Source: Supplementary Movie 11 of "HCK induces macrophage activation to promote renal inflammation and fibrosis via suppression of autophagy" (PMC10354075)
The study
The authors use knockout mice, cultured macrophages and inhibitors to test what hematopoietic cell kinase (HCK), a SRC family kinase, does in macrophages and in mouse models of kidney injury.

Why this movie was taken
It is one of four movies (9-12) of the inhibitor-treated group in a random 3D migration assay; movies 1-4 are wild type and 5-8 HCK knockout. Mouse bone marrow-derived macrophages pretreated with dasatinib, a non-selective HCK inhibitor, were embedded in Matrigel in a glass-bottom chamber and imaged every 3 min for 10 h. Z stacks (30 µm steps, 1500-2000 µm above the glass) were projected, converted to 8-bit and thresholded, so cells appear as dark outlines or specks on white. The first 15 images were removed; the file has 185 frames. No fluorescent marker is described. Single panel, no printed clock or scale bar. Overlays are from ImageJ TrackMate: each circle marks one detected cell (object diameter set to 40 µm); coloured lines appear to be cell tracks.

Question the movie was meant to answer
How, and how fast, do dasatinib-treated macrophages move within a 3D matrix?

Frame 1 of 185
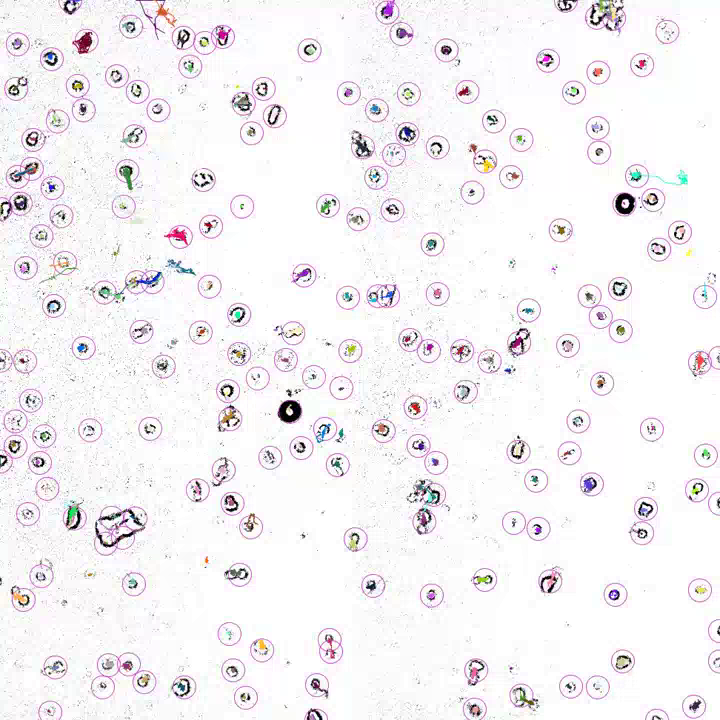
Bone marrow-derived macrophages sit dispersed in Matrigel, a laminin- and collagen IV-rich gel, with no imposed chemical gradient, so any movement should be self-driven wandering. In other work, macrophages cross dense matrix by mesenchymal migration, using actin protrusions, integrin adhesions, podosomes and proteases to open a path, while in looser gels they can squeeze through as rounded, amoeboid cells. SRC family kinases, HCK among them, link integrin signals to podosomes and actin turnover. Dasatinib blocks HCK but also its relatives LYN and FGR, as well as ABL and the CSF1 receptor, so slow movement here could not be assigned to HCK alone.

At the start, most cells are single and compact, outlined as small closed or broken rings with no obvious leading process; a minority are elongated or irregular, and a few touch or cluster. Rounding fits weak adhesion and protrusion, but recently embedded cells may also look this way, and thresholding can erase thin protrusions. The tracks already drawn probably cover the whole recording: most are tight knots within a cell's own footprint, while a few extend several cell diameters. If so, they forecast mostly confined cells with a motile minority, which later frames must confirm.

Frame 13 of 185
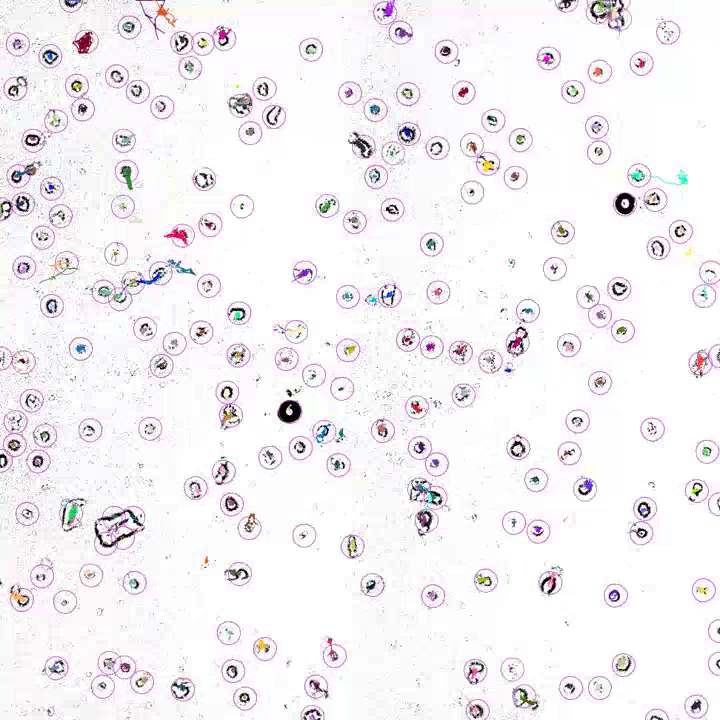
Over about 36 minutes, most dasatinib-treated macrophages stay where they were embedded: their rounded outlines flicker and jitter within roughly one cell width, without net travel. Neighbours and the two dense, immobile bodies hold their positions too, so drift is not hiding movement. Weak adhesion or protrusion under the drug could cause this, but untreated wild-type macrophages filmed in the same assay are about as confined, so the gel itself may be what holds them.

A few cells do advance. One macrophage in the upper-left group moves about 20 µm along its already drawn track in roughly 15 minutes (about 1.3 µm/min), taking each circle as 40 µm, and then holds its new place. This supports the idea that the tracks cover the whole recording, and suggests that some cells keep working motility machinery.

Lower left, an elongated body broadens at one end and stays wide, possibly spreading or protruding without translocating; a focus shift could also do this. Circles that appear or vanish over faint outlines reflect detection rather than cells arriving or dying.

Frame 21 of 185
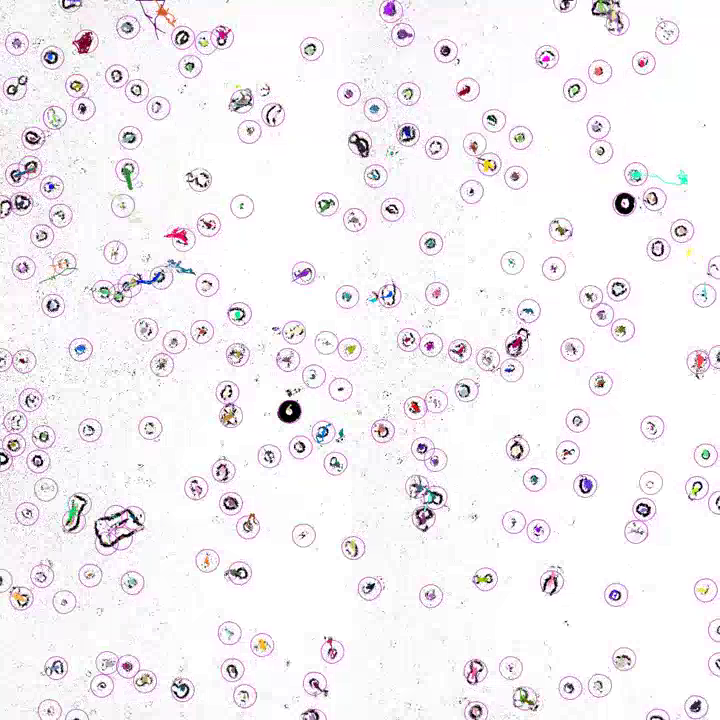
Most dasatinib-treated macrophages are still confined after another 24 minutes. They wobble in place while the dense bodies stay fixed, and the largest centre shifts are about 5-10 µm, scarcely more than the outlines' own flicker. Cells lying on the longest tracks, such as the one beside the upper-right dense body, have hardly advanced along them. If the tracks cover the whole recording, their longer excursions come later, so motility is probably intermittent.

Shape change continues without much travel. In the upper-left quarter, one rounded macrophage opens its outline and develops a side lobe that persists, shifting its centre by roughly 10 µm. This fits residual actin-driven protrusion that does not yet become sustained traction, probably because adhesion or matrix opening is limiting, though thresholding could exaggerate the lobe.

The elongated lower-left body is now longer, with a narrow waist between two wider ends, so the earlier broadening was not lasting spreading; remodelling or a focus shift could explain it.

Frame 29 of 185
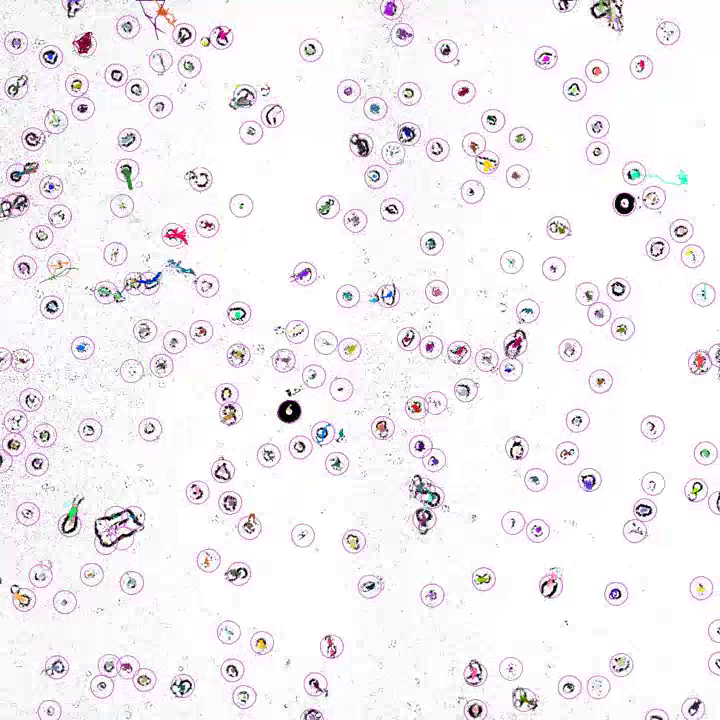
Dasatinib-treated macrophages remain mostly confined over these 24 minutes, but a few show that polarity and traction are not abolished. In the upper-left group, the cell that advanced earlier goes back to the place where it began, covering about 25 µm, most of it within 6-9 minutes (near 3 µm/min), and then rests beside its neighbour, more than halving the gap between them. A second cell just above shifts about 10-15 µm along its own track. The approach need not be attraction, since the cell is returning over ground it has already crossed.

Near the top edge, a faint macrophage with a long curved outline appears early in the interval where none was outlined before, probably by entering the imaged depth, and stays there.

The elongated lower-left body stays long but pinches in the middle into a dumbbell, after which its upper bulb narrows to a thin tail and its mass gathers at the lower end as a teardrop. Actomyosin contraction could be pulling one end in, although the thin end could instead be a new protrusion. Near the dense central body, a rounded cell becomes angular without leaving its site.

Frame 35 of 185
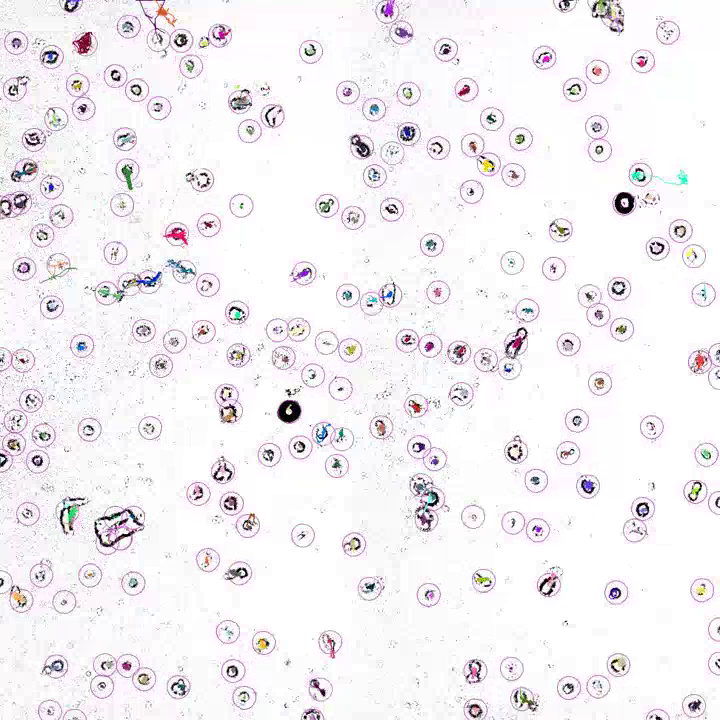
Two dasatinib-treated macrophages travel during these 18 minutes while most still fail to turn shape change into movement. The faint cell that appeared near the top edge sets off toward that edge, covering about 40 µm in the last 9 minutes (over 4 µm/min), with a compact front and a thin tail trailing behind it. A front with a trailing rear suggests a polarised cell pulling its rear along. The uppermost cell of the upper-left group, only weakly outlined, shifts about 20 µm along its track (roughly 1 µm/min). The cell beside the upper-right dense body does not leave its resting place; it only wobbles within it.

The elongated lower-left body keeps reorganising in place. Its bulky lower end narrows while its thin upper end widens into a bent, open-topped form. That weakens my earlier reading of the upper end as a retracting tail; it may have been a protrusion that has now spread, though refocusing could also contribute. The angular cell near the dense central body extends a narrow upper lobe without leaving its site, as expected if actin-driven extension is not matched by firm adhesion or an opening in the matrix.

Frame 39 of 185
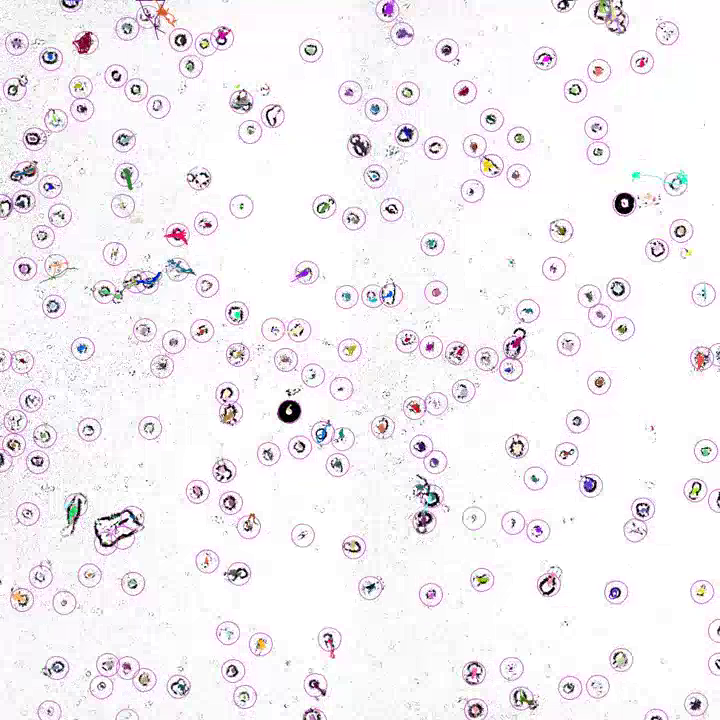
One dasatinib-treated macrophage abruptly leaves its site. The cell beside the upper-right dense body stays put for about 3 minutes, then moves along its long track, covering roughly 60-65 µm in the next 9 minutes, fastest at the start. At about 7 µm/min it is several times faster than the short steps of other cells. Its outline stays rounded with no visible leading process, which suggests amoeboid squeezing or sliding through a loose pocket of gel; passive slippage is also possible, although the adjacent dense body and neighbours hold still. In other work, loss of HCK reduces mesenchymal but not amoeboid migration of macrophages [PMC4594015], so a rounded burst could survive HCK inhibition.

The faint macrophage near the top edge moves differently: it continues about 45 µm in 12 minutes (near 4 µm/min), drawn out with a tail behind it, so elongated migration is not abolished either.

Elsewhere, protrusions are reversible. The lower-left body closes its bent form into a narrow spindle, and the cell near the dense central body loses its upper lobe and rounds up, neither travelling far.

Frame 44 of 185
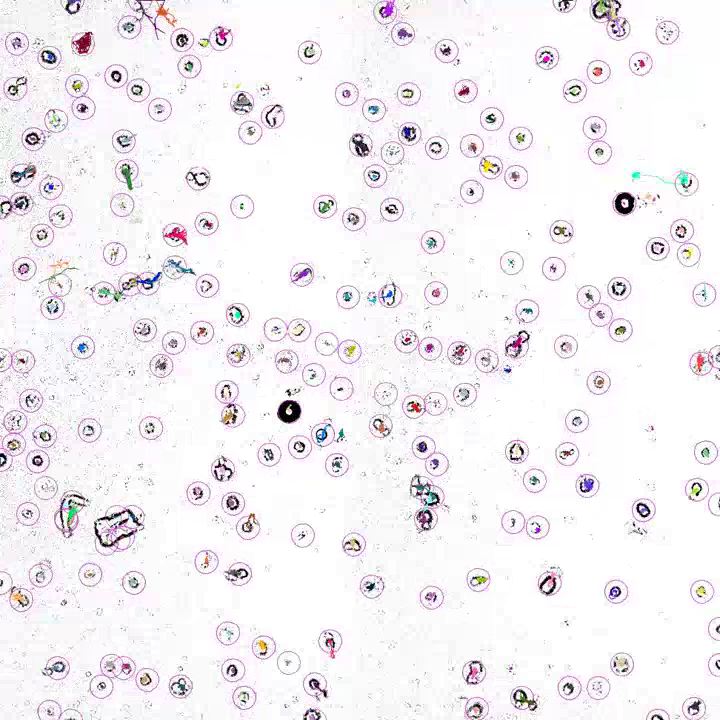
The fast cell beside the upper-right dense body finishes its burst and settles. It gains roughly another 15-20 µm, mostly within the first 6 minutes, then stays at the far knot of its track, still rounded. Its run was therefore brief, bracketed by pauses, as if the cell crossed a compliant pocket of gel and then met resistance or lost polarity; which of these stopped it is a guess.

The lower-left body reopens from a narrow spindle into a broad, hooked arch, its upper end widening while its lower end stays near the same place. This repeated opening and closing suggests that actin-driven remodelling survives dasatinib without being converted into travel, although rotation or refocusing could contribute.

In the upper-left group, the two cells that had drawn close sit slightly farther apart, by roughly 10 µm, which weakens attraction as an explanation for their approach. Most other macrophages remain confined.

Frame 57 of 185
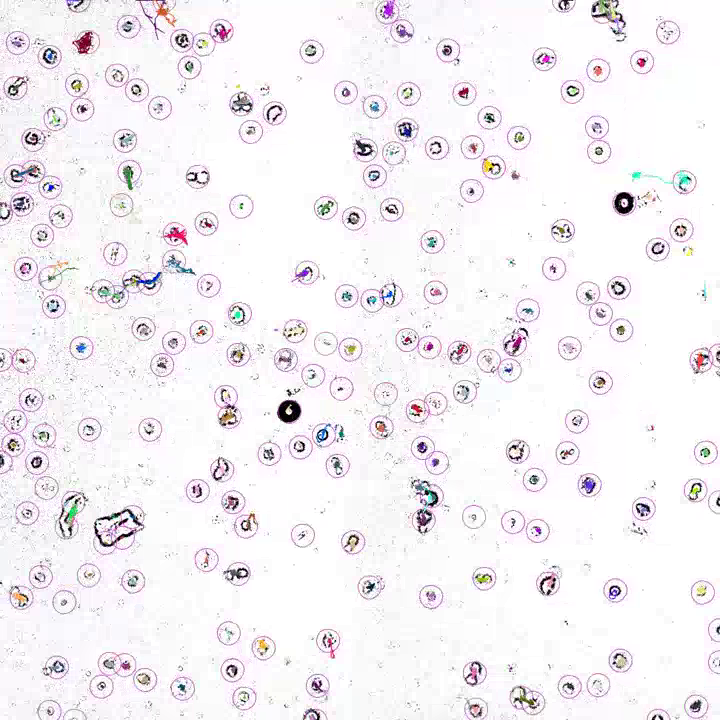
Most dasatinib-treated macrophages remain confined over these 39 minutes, and the recently fast cell has not resumed its run. It stays rounded at the far knot of its track, shifting only a few micrometres. Its burst is now followed by a pause several times longer, so its motility is episodic; resistance from the gel and loss of polarity remain equally plausible causes.

Residual crawling is slow. One central macrophage shifts about 10 µm along its short track, averaging near 0.25 µm/min, and the upper cell of the upper-left group moves a similar distance. The two cells below it narrow their gap slightly again, so their spacing fluctuates without clear attraction or repulsion.

The lower-left body closes its hooked arch into a long, slightly sinuous form without leaving its place. The large box-like body beside it keeps its shape, which argues against field-wide refocusing, though local tilting remains possible. Reversible remodelling without net travel fits surviving actomyosin activity with poor anchorage, a mechanism these outlines cannot test directly.

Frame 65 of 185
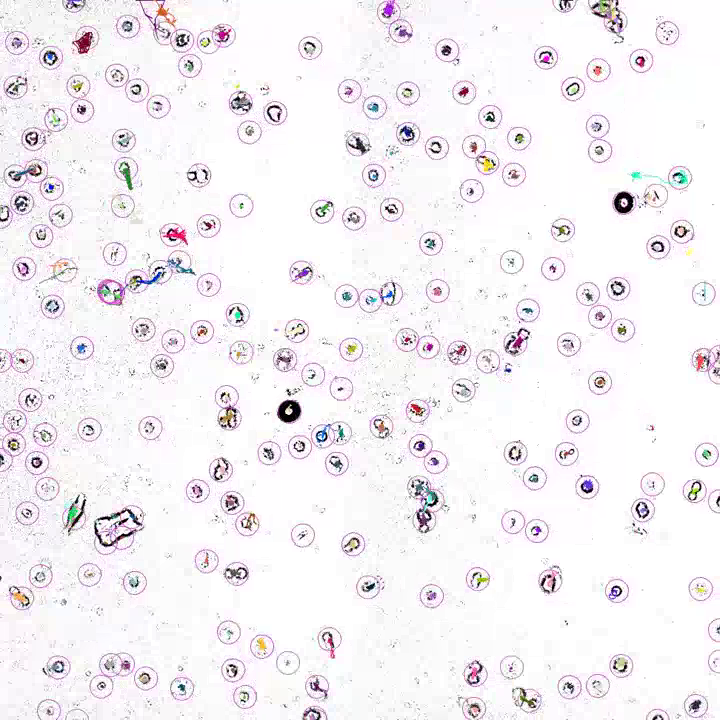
Residual motility shows most clearly in the upper-left group, where one dasatinib-treated macrophage rests for about 6 minutes, travels about 27 µm along its track in the next 9 (near 3 µm/min), and then stops. It reoccupies a place it held early in the recording, so it is moving between two sites rather than exploring new gel. In doing so it leaves its lower neighbour and closes on the upper cell, which shifts about 10 µm in the same general direction. Leaving a near neighbour further argues against lasting adhesion or attraction between them.

Two fainter cells also move. One enters at the top edge and travels about 35 µm inward, and a barely outlined one farther left slides about 25 µm, mostly within 6 minutes; both could also be changing depth.

The formerly fast cell stays rounded within its terminal knot. The lower-left body broadens in its middle and tapers at both ends, again without leaving its site. Most other macrophages remain confined; these outlines cannot show whether integrin signalling, actomyosin force or gel resistance is limiting.

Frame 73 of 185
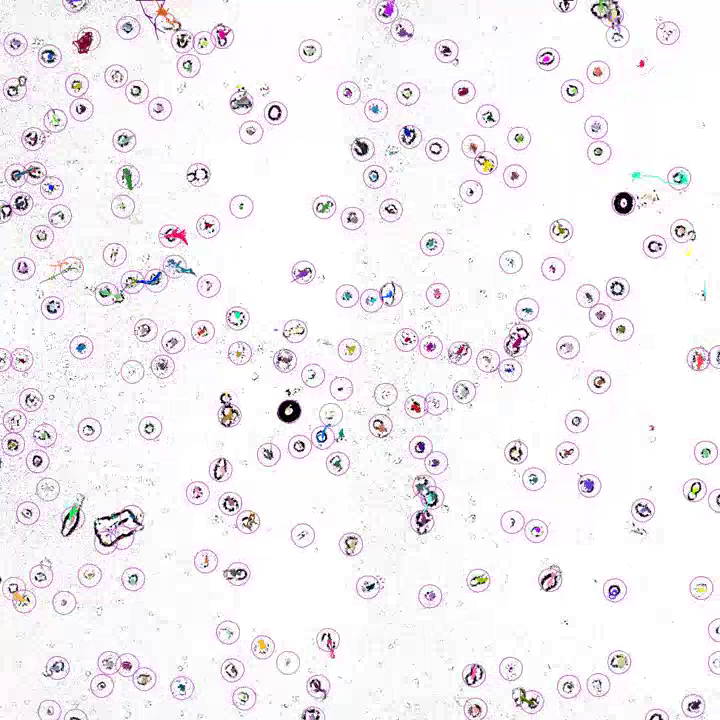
One macrophage in the upper-left group reverses direction: the cell that had left its lower neighbour hardly moves for about 15 minutes, then returns roughly 15 µm toward it within the next 9, at about 1.5 µm/min. This cell is therefore able to move but with little directional persistence, as if its polarity collapses and re-forms, or the cell slides back through a passage it has already opened. The return reuses its existing track, so attraction is not needed to explain it. A neighbour farther toward the top of the field stays put for most of the interval and shifts about 10 µm along its own short straight track only in the last 3 minutes, too recent to call travel.

Shape still changes at fixed sites. The lower-left body slims, then gathers its bulk at the lower end beneath a thin upper tail, recovering the teardrop seen earlier without a sustained advance; this favours reversible contractility over migration, though tilting remains possible. A streak-like macrophage in the upper centre opens into a rounder form, perhaps retracting. The formerly fast cell stays paused, and most others remain confined.

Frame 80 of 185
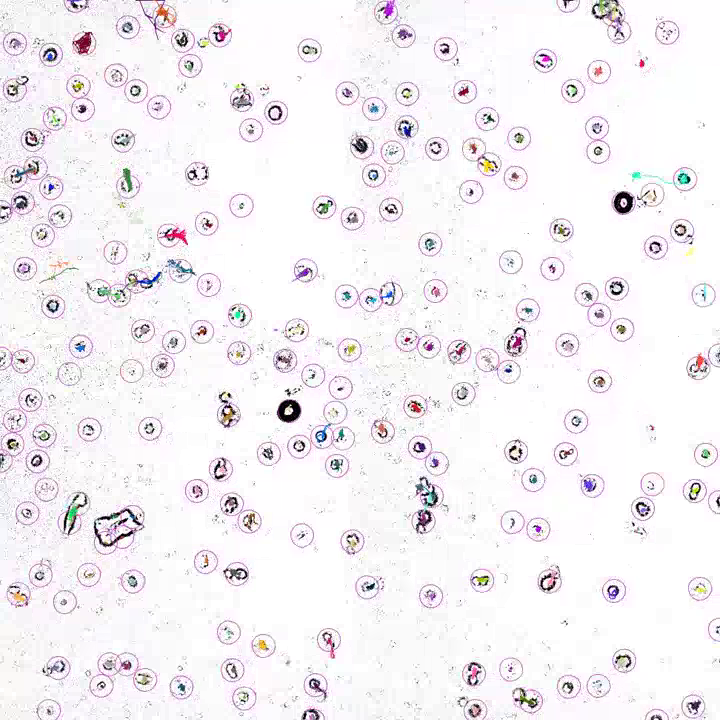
Residual motility continues as short steps in a few cells, while most dasatinib-treated macrophages remain confined. The upper-left cell that reversed carries on back without a break, gaining about another 15 µm in the first 6 minutes until it rests against its lower neighbour. The whole return is therefore one continuous backtrack of about 15 minutes, perhaps through gel it has already loosened, although matrix opening is not visible. Farther toward the top, the neighbour on a short straight track jumps about 14 µm in a single 3-minute step and then stays near the far end of its path; either the cell slips along or a long body is now outlined at its other end. A cell near the right margin shifts about 15 µm. The formerly fast cell stays within its resting site.

The lower-left body again broadens its thin upper end, losing its bottom-heavy teardrop; its upper end opens, narrows and reopens, so cortical contraction and protrusion probably alternate without secure anchorage. The streak-like upper-centre macrophage likewise flips between narrow and open outlines, so my earlier suggestion of retraction is doubtful; tilting or wobble fits as well.

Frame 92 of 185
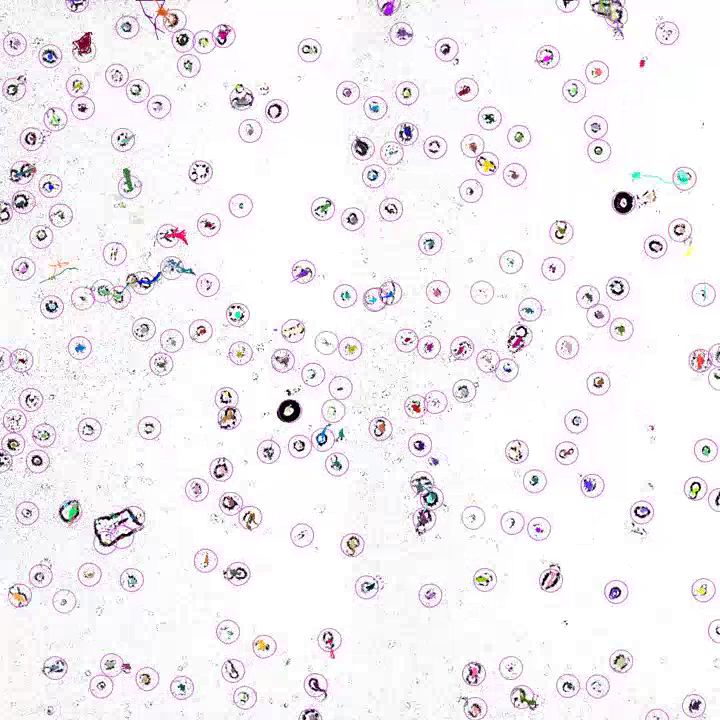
The lower-left body withdraws into a compact, nearly round form. Its narrow lower end pulls up by about 17 µm within some 6 minutes while the wide upper end stays in place, giving a blunt teardrop; the upper end then draws in more slowly over the remaining half hour, leaving a closed oval. Its length falls from roughly 70 to 40 µm with little net displacement. This looks like loss of anchorage at the lower end followed by cortical actomyosin rounding, but the body tipping end-on would look similar. It has compacted and re-extended before, so rounding alone does not indicate death or division.

Translocation stays sparse. The uppermost cell of the upper-left group shifts about 15 µm along its track, and the one near the right margin returns most of the way it came. Over 36 minutes these average only 0.3-0.4 µm/min. The cell that backtracked now rests beside its lower neighbour, close enough that one circle covers both. The formerly fast cell remains paused, and most other dasatinib-treated macrophages stay confined.

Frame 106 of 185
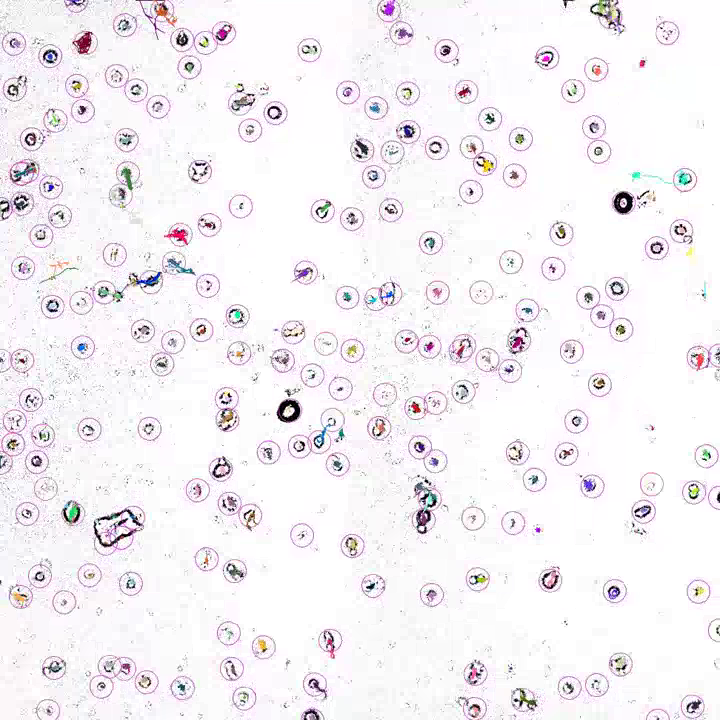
A few dasatinib-treated macrophages make short steps over these 42 minutes, while most stay confined and the formerly fast cell remains paused. Toward the top of the upper-left quarter, the cell on the short straight track holds its far position for about 27 minutes, then returns about 27 µm to its starting end within 12 minutes (over 2 µm/min), again going back over its own path.

Beside it, in the last 3 minutes, a larger and ragged macrophage is outlined where only a faint, motionless object had been detected. So sudden an arrival suggests a cell coming into the imaged depth from above or below, rather than the faint object moving.

One macrophage above the upper-left group, stretched into an irregular, streaky form, shortens and rounds up as its centre shifts about 25 µm back into its track cluster, mostly within 12 minutes. This looks like cortical contraction pulling in a poorly anchored extension, so part of the shift is shape change. The cell that had backtracked moves off its lower neighbour by only about 10 µm. The lower-left body stays compact, its longest hold in that form so far.

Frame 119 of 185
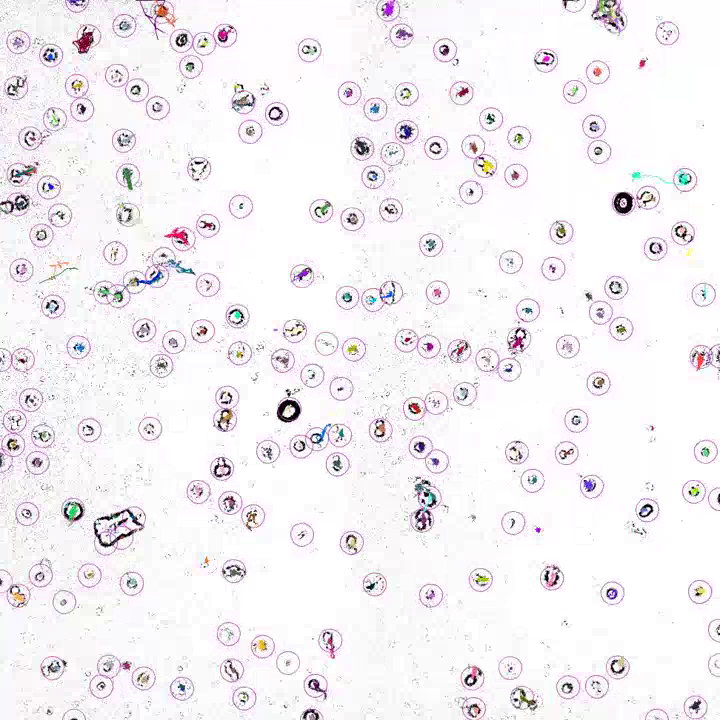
The newly arrived macrophage beside the short straight track shows that rapid movement remains possible. It wanders about 20 µm one way, then in the last 6 minutes moves about 32 µm away from the straight-track cell (near 5 µm/min). Its ragged, shifting outline keeps no clear front or tail, so amoeboid squeezing through compliant gel is likely, although a slip or change of depth could contribute, since it had only just come into view. Its neighbour on the straight track hardly moves meanwhile.

In the upper-left group, the cell that had backtracked steps about 15 µm away from its lower neighbour in the first 6 minutes (over 2 µm/min) and then holds its place. The uppermost cell is weakly outlined and often undetected; its last position lies about 20 µm along its track, which may be only a different part of the cell being outlined. The lower-left body rounds further from oval to nearly circular, consistent with cortical tension without anchored ends, or end-on tilting. Most other macrophages, including the formerly fast one, stay confined.

